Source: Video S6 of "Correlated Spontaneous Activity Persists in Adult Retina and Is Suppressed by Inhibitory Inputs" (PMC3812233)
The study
The authors use patch-clamp recording and calcium imaging in isolated wholemount retinas of wild-type C57BL/6J mice to ask whether circuits that produce spontaneous activity during development still work in adulthood, and what controls them.

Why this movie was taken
It belongs to a set testing drugs against sodium channels, glutamate uptake and gap junctions. Here TBOA (25 µM), a blocker of excitatory amino acid transporters, is applied, according to the text together with SST (strychnine, SR-95531, TPMPA: blockers of glycine, GABA-A and GABA-C receptors). Cells of the ganglion cell layer are loaded with the calcium dye Oregon Green BAPTA-1 AM. Single panel, pseudo-coloured ΔF/F calculated per pixel against the initial frame; presumably blue is low and red is high. 20× magnification. Acquired at 24 frames per second and averaged in pairs to 12 ΔF/F frames per second; no clock or scale bar. Playback speed, exact age and exact field size for this movie are not stated.

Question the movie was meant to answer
With glutamate uptake blocked, what spontaneous calcium activity occurs, and where, how often and how fast does it change across the field?

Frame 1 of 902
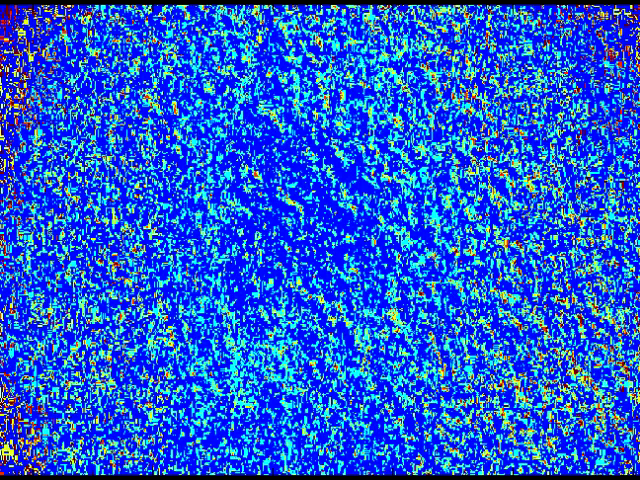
The ganglion cell layer of this isolated adult retina holds ganglion cells and displaced amacrine cells, loaded with Oregon Green BAPTA-1, which brightens when depolarisation lets calcium in. Bipolar cells normally excite them by releasing glutamate in the inner plexiform layer. Amacrine cells restrain both partners with glycine and GABA, while transporters, mainly on Müller glia but also on neurons, clear the glutamate and keep each synapse's influence local.

Here both brakes are reportedly removed: SST blocks inhibition, and TBOA blocks uptake, so glutamate should linger and may spill over to neighbouring synapses and cells. In the developing retina, lateral glutamate signalling of this kind drives waves just before eye opening [PMC4861735]. The experiment asks whether adult circuitry can still recruit cells together, and whether that activity spreads as a front, flashes locally or stays raised.

At this moment the layer shows no front or broad calcium event; most of the signal is pixel-sized speckle. The lower far corner is slightly raised around one compact, soma-sized spot, so a small excitation may already be under way there. The stronger speckle at the margins probably reflects dim baseline fluorescence, which inflates ΔF/F noise. Because the signal is relative, it cannot tell us whether resting calcium is already raised by the drugs.

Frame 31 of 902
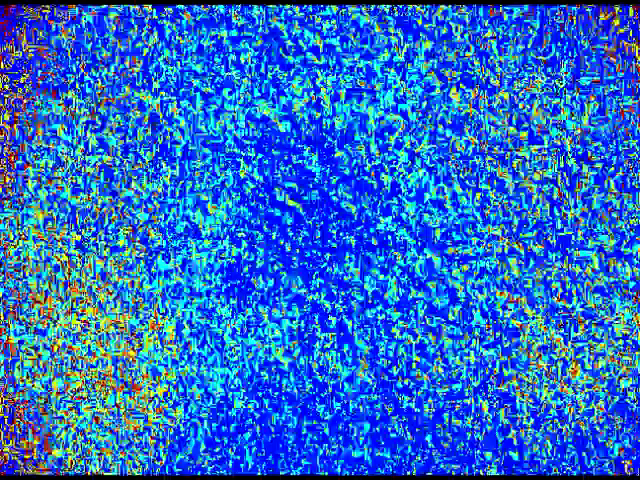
The ganglion cell layer is starting a regional calcium rise in a broad patch near one edge of the field, in the lower half. ΔF/F there is elevated by about halfway through the interval, dips as the whole field briefly dims, then reaches its highest level at the end, while the central tissue stays near baseline. The opposite lower corner has its own brief excitation: it peaks around mid-interval, together with one soma-sized signal, and then falls. That is more than noise, because a cell body rises and falls with its surroundings; it may be the edge of an event lying mostly outside the field.

The main patch is probably many neighbouring cells and their processes depolarising together, as expected if bipolar-cell glutamate escapes uptake and accumulates over many synapses without inhibition to restrain it. It builds over about 1 s. (Each ΔF/F image appears to be repeated for roughly 2.5 movie frames, so at 12 images per second 30 movie frames last about 1 s.) That suits summed calcium entry better than single brief spikes. The boundary is still diffuse, so spread cannot yet be established. Slow baseline drift, amplified where resting fluorescence is dim, remains an alternative; recovery or advance into the quiet centre would argue for activity.

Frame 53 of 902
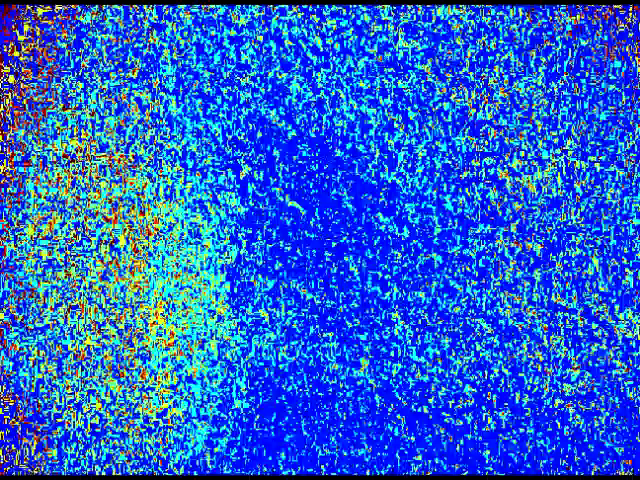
The ganglion cell layer is now recruiting neighbouring cells into a spreading calcium wave. The active region's inner border advances about a sixth of the field width toward the quiet centre in about 0.7 s, taking 30 movie frames as 1 s. It also extends sideways along the edge, and its boundary sharpens while the tissue ahead stays near baseline. Behind it, the region that rose first is beginning to weaken. This advance makes the baseline drift I considered earlier unlikely as the main cause.

Such slow progress argues against ganglion cell axons simply carrying spikes across the field, which would look almost simultaneous here. More probably, each active patch releases glutamate that escapes uptake and depolarises nearby bipolar, amacrine or ganglion cells, with bipolar cells then releasing more. Gap junctions could help. The early decline suggests calcium clearance after excitation falls, perhaps through vesicle depletion or adaptation. Most individual cells remain unresolved, and this movie alone, without a TBOA-free comparison, cannot show that TBOA causes the spread.

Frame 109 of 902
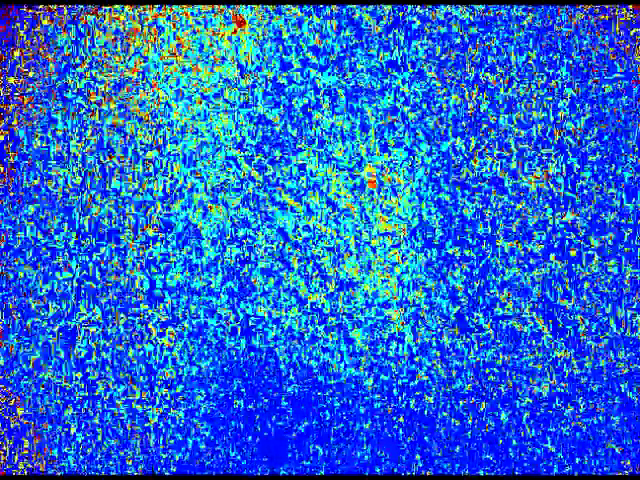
The ganglion cell layer now carries the calcium rise as a travelling wave. The leading border has moved about a third of the field width into the previously quiet centre in roughly 1.9 s, taking 30 movie frames as 1 s, while the tissue active first has largely fallen toward baseline. Part of that fall coincides with a field-wide dimming, but the lasting loss behind the front points to real recovery. So even with uptake reportedly blocked, excitation here is transient: probably bipolar-cell release runs down or receptors desensitise, then calcium is cleared.

The spread is uneven. One flank extends along the original edge and stays raised longest, whereas the tissue beside the advancing centre remains quiet. Simple glutamate diffusion should spread more evenly, so local excitability probably shapes the path; a patch still refractory from earlier activity is one possibility. Two compact, soma-sized signals now stand out near the front and on the persistent flank, possibly strongly responding ganglion or displaced amacrine cells.

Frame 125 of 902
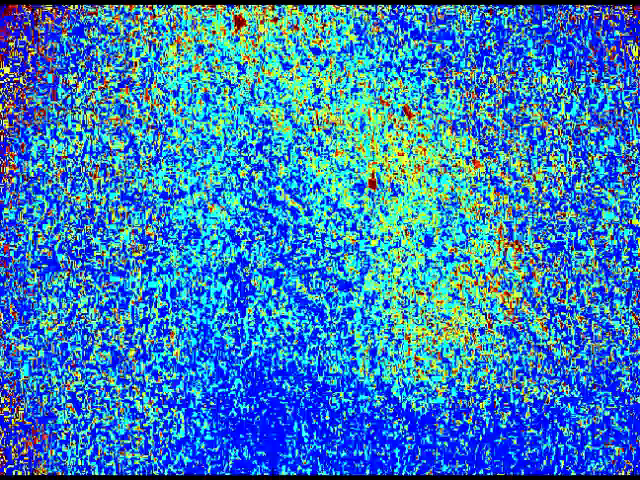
The wave is now recruiting the far half of the ganglion cell layer, and it is moving faster. Its leading border covers about a seventh of the field width in roughly 0.5 s, taking 30 movie frames as 1 s, between one and a half times and twice its earlier pace. The delayed flank and the central advance have joined into one oblique band, while the flank's first-active tissue fades. Some tissue between them was therefore late rather than unresponsive, which weakens my refractory-patch suggestion there. Converging glutamate from two active sides might have brought it to threshold.

Signal is strongest close behind the front, as expected if each patch is re-excited locally rather than by glutamate diluting from one source. Compact, soma-sized signals persist or newly appear within the band, so some individual cells probably load more calcium than the surrounding neurites. Tissue along one border still responds little; bright resting fluorescence could be masking a response there. A general brightening in the last frame makes the final amplitude uncertain, but the advance was already visible before it.

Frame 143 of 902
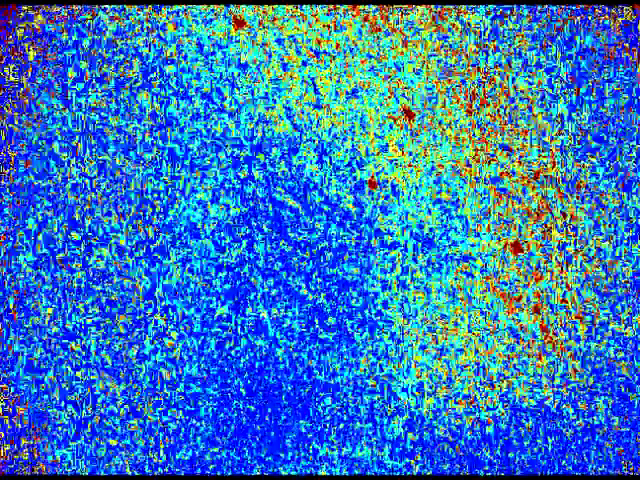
The travelling wave is still recruiting new tissue and keeps most of its faster pace: over about 0.6 s, taking 30 movie frames as 1 s, the leading part advances roughly a seventh of the field width. The lagging flank covers more ground, about a fifth, so the oblique front straightens. This fits conduction that varies with local excitability, perhaps helped where the flank receives glutamate from already active neighbours.

Behind the front, the central tissue continues to recover. One soma-sized signal consolidates as the front reaches it, then persists; another remains high near the trailing edge while its surroundings fade. Somata probably clear calcium more slowly than thin neurites because they have less surface for their volume, although prolonged firing could do the same. These may be ganglion or displaced amacrine cells.

The stronger ΔF/F near the far edge suggests vigorous recruitment, but dim resting fluorescence there could exaggerate it. Tissue along the quiet border still responds weakly.

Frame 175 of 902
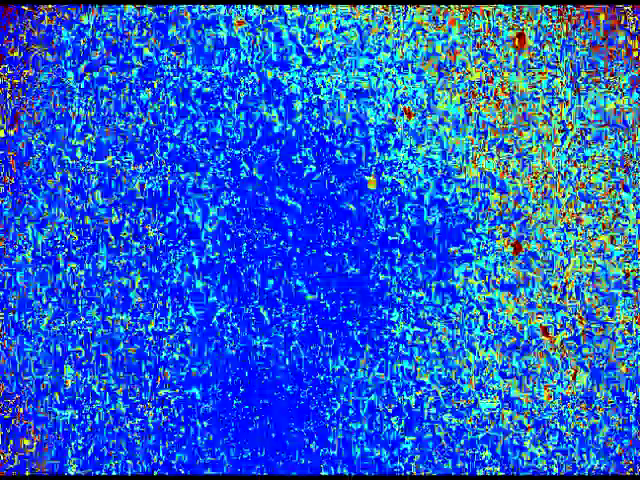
The wave has swept to the far edge of the ganglion cell layer and is now leaving the field, while the tissue behind it recovers. The front crosses the last quiet strip in roughly 0.7 s, taking 30 movie frames as 1 s, putting the whole crossing at about 5 s. The trailing border follows at a similar pace, so the wave travels as a moving band of excitation. The recovered centre does not re-ignite beside still-active tissue, which suggests a refractory period, probably from depleted bipolar-cell vesicles or desensitised receptors, despite the reported uptake block.

A new soma-sized signal builds near the upper far corner as the wave arrives, while those passed earlier fade, one of them noticeably later than its surroundings. This order supports cell bodies recruited by the wave and clearing calcium slowly, though prolonged firing remains possible. The lower far corner, which fired briefly at the start of the movie, is recruited again, and its soma-sized signal returns. About 4 s was therefore enough for that tissue to recover at least partly.

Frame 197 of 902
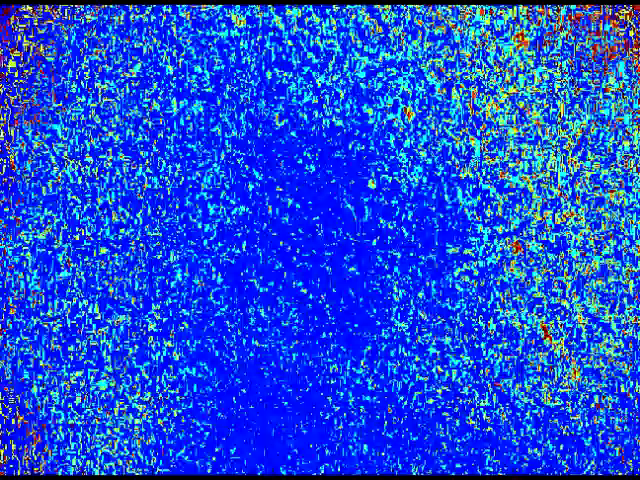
The ganglion cell layer is now mainly recovering, with calcium falling across the far side as the wave's excitation ends. Over about 0.7 s, taking 30 movie frames as 1 s, ΔF/F there weakens but stays above the quiet centre. The decline looks more like a graded fade than a clean trailing edge, so calcium clearance by pumps and exchangers probably now sets the pace, though some residual glutamate drive could slow it.

The soma-sized signals weaken too, yet still stand out from their surroundings. The one nearest the centre, recruited first on this side, is now the weakest, while those recruited later on the far side remain strong. An elongated, process-like signal in the lower far side also stays high. This roughly follows the order of recruitment, supporting slow somatic clearance within the same event rather than independent firing.

Near the side where the wave first appeared, the lower tissue brightens slightly by the end. It may be regaining excitability, but without a front or resolved cell bodies, drift or noise over dim resting fluorescence is equally plausible.

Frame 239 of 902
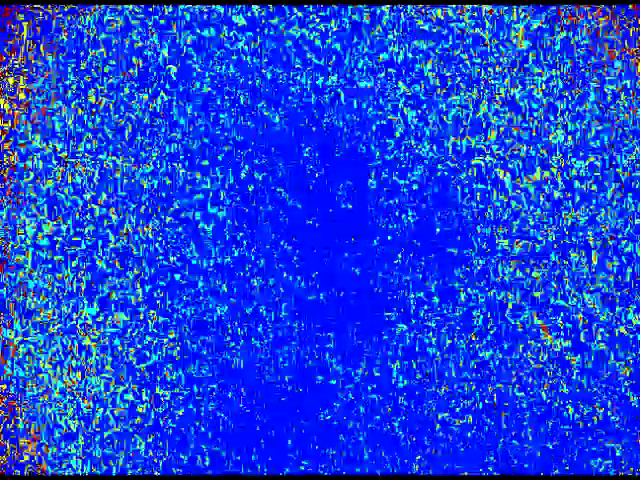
The ganglion cell layer is finishing its recovery on the far side, while the side where the wave entered may be starting to depolarise again. Over about 1.4 s, taking 30 movie frames as 1 s, far-side calcium falls unevenly to a low level. The soma-sized signals dim with it, to about half their earlier strength. The longest-lasting signal is not one of the round somata but the elongated, process-like one in the lower far side. A gradual loss without a second rise supports slow calcium clearance after one shared excitation rather than continued independent firing, at least for the somata.

Along the first-active edge, ΔF/F strengthens in the final fraction of a second, in a patch that then broadens toward the lower corner; the centre stays quiet. The slight rise noted there earlier did not build steadily. If this one is real, these cells have regained excitability roughly 7 s after the first rise, perhaps as bipolar-cell vesicles refill and receptors recover. Without an advancing front, noise over dim resting fluorescence remains possible; movement inward would settle it.

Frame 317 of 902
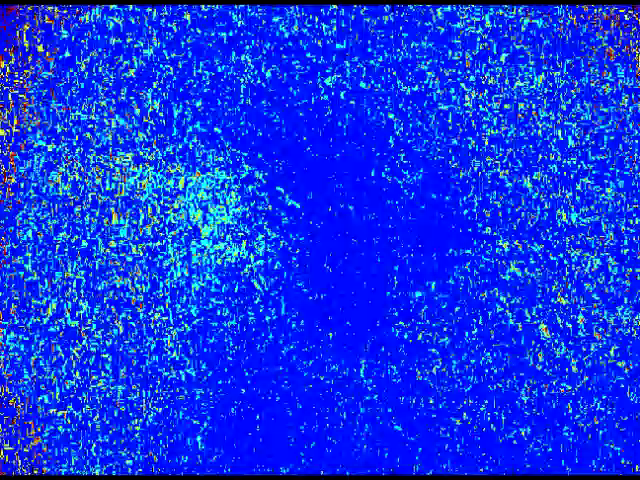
The ganglion cell layer has fired a second wave from the side where the first appeared, confirming that those cells have regained excitability. Calcium rises along that edge within about half a second. The front then moves inward from roughly a fifth to two-fifths of the field width over the next 1.7 s, taking 30 movie frames as 1 s, while the edge and lower corner recover.

This wave is about half as fast as the first was over the same tissue, and it loses breadth: by the end it is a weak, compact patch beside the quiet centre. The tissue ahead fired about 8 s earlier, so its bipolar terminals may be only partly refilled, releasing too little glutamate to recruit neighbours quickly. Bright resting fluorescence in the centre could lower the amplitude, but explains the slowing and narrowing less well.

The elongated signal on the far side still persists faintly after the round somata have nearly returned to baseline, too long for my slow-clearance account to be comfortable; continued local firing or slight tissue movement may contribute.

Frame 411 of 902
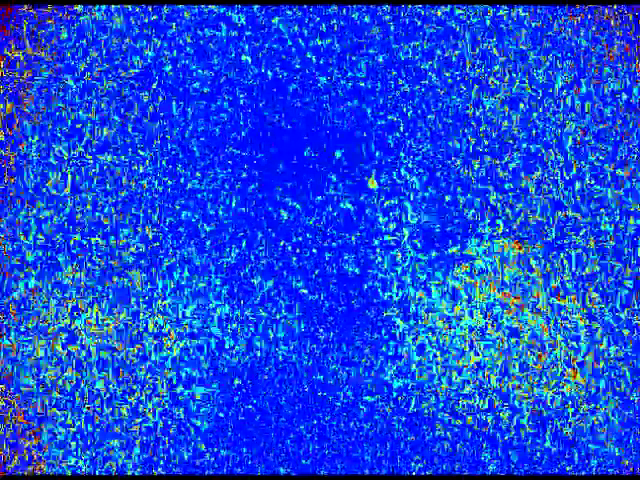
The second wave has died out and a third has entered from the lower border, so the ganglion cell layer's excitable routes are shifting. The compact patch fades beside the centre within about 1 s, taking 30 movie frames as 1 s, as expected if it met tissue still refractory from the first wave. Almost immediately afterwards the lower border ignites over a broad stretch, having responded only weakly before. That counters my idea that bright resting fluorescence masked its response; more probably those cells were largely spared and had glutamate in reserve.

The wave splits around the centre. One arm weakens as it turns toward the side that fired in the second wave some 4 s before. The other strengthens and advances about a quarter of the field width in 1 s through far-side tissue that has rested 8–9 s. Recent firing history thus probably steers propagation. Soma-sized signals reappear there, and one lights up beside the centre as the faint leading edge nears it. This wave could be newly initiated, or the second wave returning from outside the field.

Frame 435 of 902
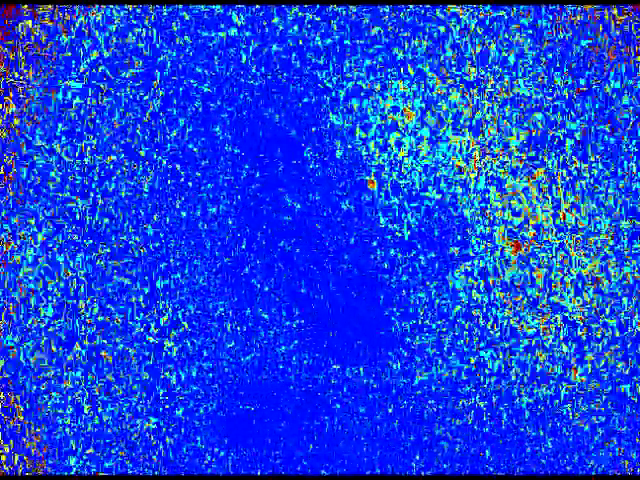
The third wave is sweeping on through the far side of the ganglion cell layer while its other arm dies out. Over about 0.8 s, taking 30 movie frames as 1 s, the surviving front advances roughly a sixth of the field width toward the upper border, and calcium falls behind it in the lower tissue. It moves as a band again, so excitation is still self-limiting.

The cells light up in order. The soma-sized signal beside the centre strengthens first, and another farther along stands out about half a second into the interval, as the front reaches it. A third, recruited earlier, reaches a plateau and stays high, while the lowest far soma is already fading with its surroundings.

The band skirts the centre, which fired in the first wave before this far-side tissue and so has rested longer. Firing history alone therefore cannot steer the wave, as I suggested; partial depletion by the second wave, intrinsically lower excitability or masking may contribute, because most central tissue now sits at the bottom of the display scale.

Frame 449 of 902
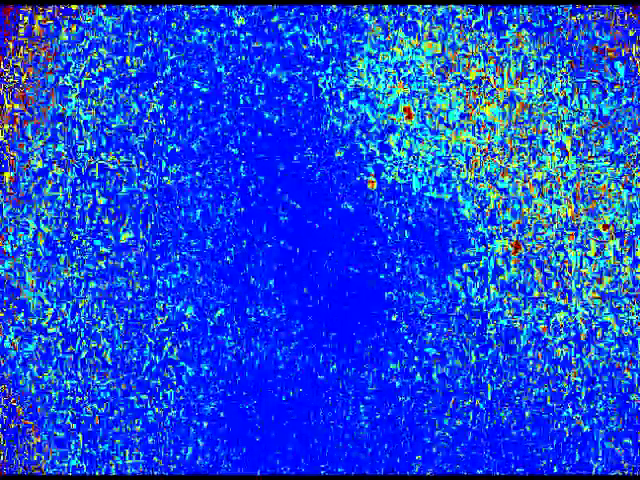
The third wave is still recruiting the ganglion cell layer toward the upper border and far edge, while excitation ends behind it. Over about 0.5 s, taking 30 movie frames as 1 s, the upper tissue fills in progressively and the lower far side weakens, so the band moves on rather than simply widening. A general brightening in the last frame exaggerates the gain, but the advance was already under way. At the same time calcium starts to rise in the opposite upper corner, on the first-active side, so a separate or externally connected excitation may be beginning there.

The soma-sized signals keep to the wave's sequence. The one beside the centre has passed its peak, while the next one along keeps strengthening to the end. That slow climb fits calcium summing over a burst of firing better than a single spike. Another compact signal near the far edge builds with its surroundings and stands out at the end, probably another cell recruited as the band reaches it.

The front still runs alongside the centre without visibly entering it. Glutamate presumably reaches that border, so these cells probably stay below threshold, although the scale floor could hide a weak response.

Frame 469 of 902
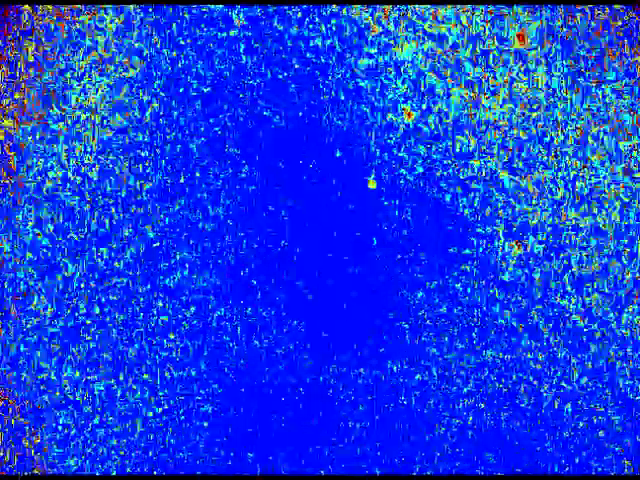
The third wave is leaving through the upper border, and most of the far side of the ganglion cell layer is now recovering, while a fourth excitation takes hold on the first-active side. Over about 0.7 s, taking 30 movie frames as 1 s, calcium falls first in the lower far side and beside the centre, then more weakly in the upper tissue. Recovery thus follows the order of recruitment, as expected if excitation ends locally and pumps and exchangers then clear calcium.

One cell near the upper border still joins late: its soma-sized signal strengthens through most of the interval, outlasting the surrounding neurites' peak. Slow somatic calcium build-up from a burst probably explains this lag. The three somata recruited earlier fade, the one beside the centre losing strength before its neighbour. The compact signal near the far edge falls back with its surroundings, as expected of a cell that responded briefly to the passing band.

The upper tissue on the first-active side has brightened since the previous interval. By the end its inner border reaches roughly a fifth of the field width from the edge, so this is a moving front rather than drift.

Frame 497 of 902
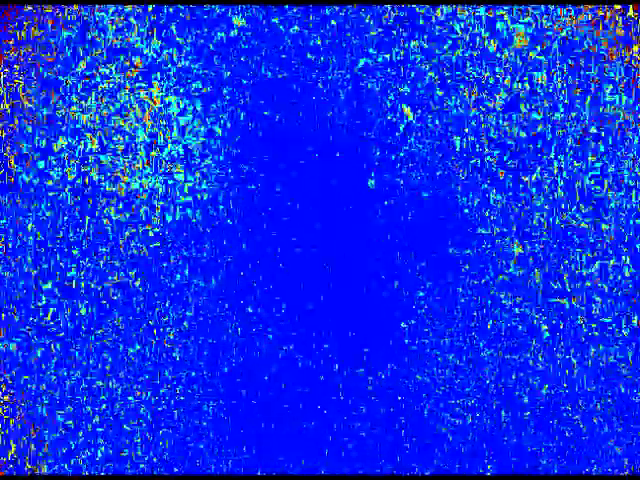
The fourth wave continues inward through the upper tissue on the first-active side. Over about 0.9 s, taking 30 movie frames as 1 s, its front advances roughly a seventh of the field width toward the centre and also spreads downward, while calcium falls along the edge behind it. The signal is again strongest just behind the front, so local re-excitation still fits.

This side became active about 7 s after the second wave began there, close to the earlier 7 s interval, so recovery of bipolar-cell release or receptors may set when it can fire again. The front travels at about the second wave's pace and slower than the first did here, probably reflecting partial recovery. The third wave could have curved around outside the field and returned, but a separate initiation is equally possible.

The far side keeps recovering. The soma beside the centre has almost vanished, and the last-recruited one near the upper border stays high longest before dimming, supporting slow somatic clearance.

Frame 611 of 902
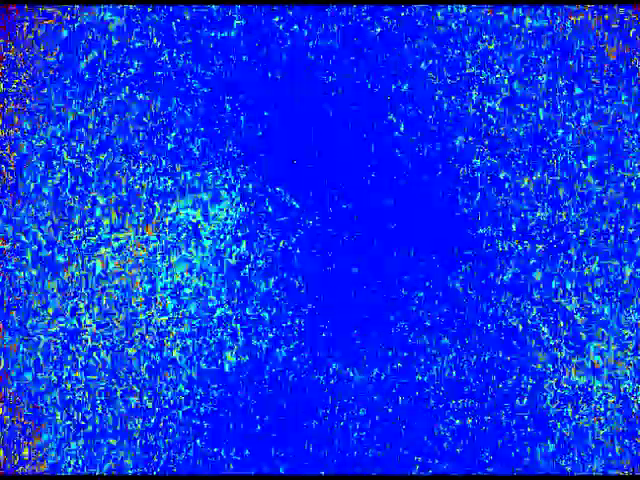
The fourth wave has failed and a fifth has started from the lower border, showing that this border can fire repeatedly. Taking 30 movie frames as 1 s, calcium on the upper first-active side holds for about 0.6 s with little further advance, then fades. The lower border re-ignites within about a second of that fade beginning, roughly 6.5 s after its part in the third wave. This is close to the 7 s intervals on the first-active side, so recovery of bipolar-cell release or receptors probably limits how often tissue fires.

The new front climbs the first-active side at about a fifth of the field width per second as the border behind it recovers. It stops abruptly where it meets tissue the fourth wave excited some 3–4 s before, as expected of refractoriness. A weaker arm spreads along the lower border; the far lower corner's late brightening, with its soma, may be that arm's arrival or a separate event. The stronger arm has switched sides since the third wave, again suggesting history-dependent routing.

One soma-sized signal appears just ahead of the front, perhaps because that cell's dendrites already reach active tissue.

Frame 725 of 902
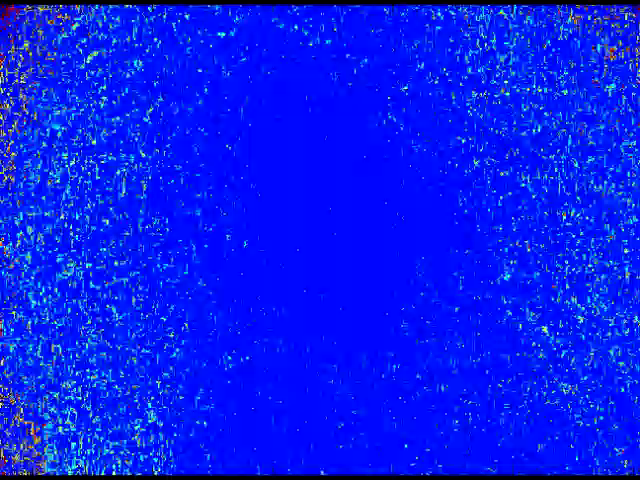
The fifth wave has failed, and the ganglion cell layer is mostly quiet again. Taking 30 movie frames as 1 s, calcium on the first-active side falls most within about 0.7 s, with no further advance, then drains over the next seconds. The front stalled where the fourth wave had recently fired, so partly refractory bipolar terminals or receptors probably could not relay it, as I proposed for the second wave. The far lower patch also fades, without joining the other arm or invading the centre.

One soma-sized signal at the side of the failed wave outlasts its neighbours. It drops at first, then holds a low plateau for about 2 s before disappearing; it looks conspicuous mainly because the surrounding tissue has gone quiet. Slow clearance or a little continued firing could sustain it, but no second rise shows that the cell fired again.

The lower corner on the first-active side brightens slightly at the end. It could be the next initiation, but dim resting fluorescence makes noise there equally plausible until a front moves.

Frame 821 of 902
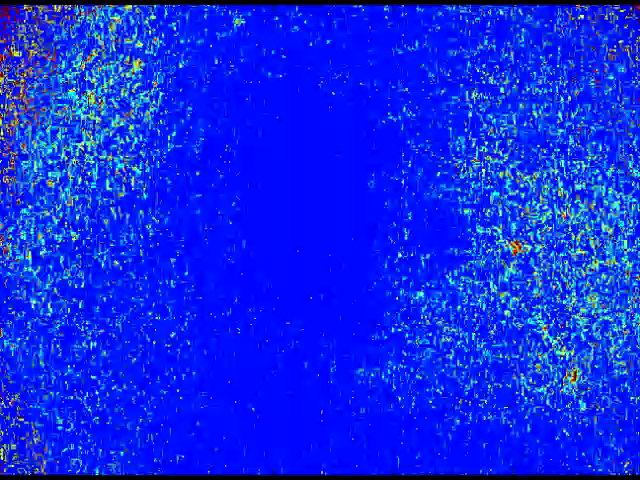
The ganglion cell layer is firing a sixth wave on the far side, while another excitation spreads independently, or connects outside the field, through the upper first-active side. Taking 30 movie frames as 1 s, lower far-side calcium rises about 1.5 s in, and the upper first-active side follows some 0.7 s later. The far-side front then climbs roughly a quarter of the field width per second, close to the third wave's pace, and the tissue below begins to recover.

Two cells join in order: the lowest far soma appears first and stays high as its surroundings fade, then a second soma farther up the far side brightens as the front reaches it. The soma at the centre's edge has hardly responded yet. The band again skirts the centre despite its long rest, so low excitability or masking there is more likely than refractoriness; central tissue now lies at the floor of the display scale, where a weak response would not show.

Much of this far-side tissue waited about 12 s, so recovery probably permits firing, but an initiating or arriving wave decides when. The lower-corner brightening I flagged last time faded without producing a front.

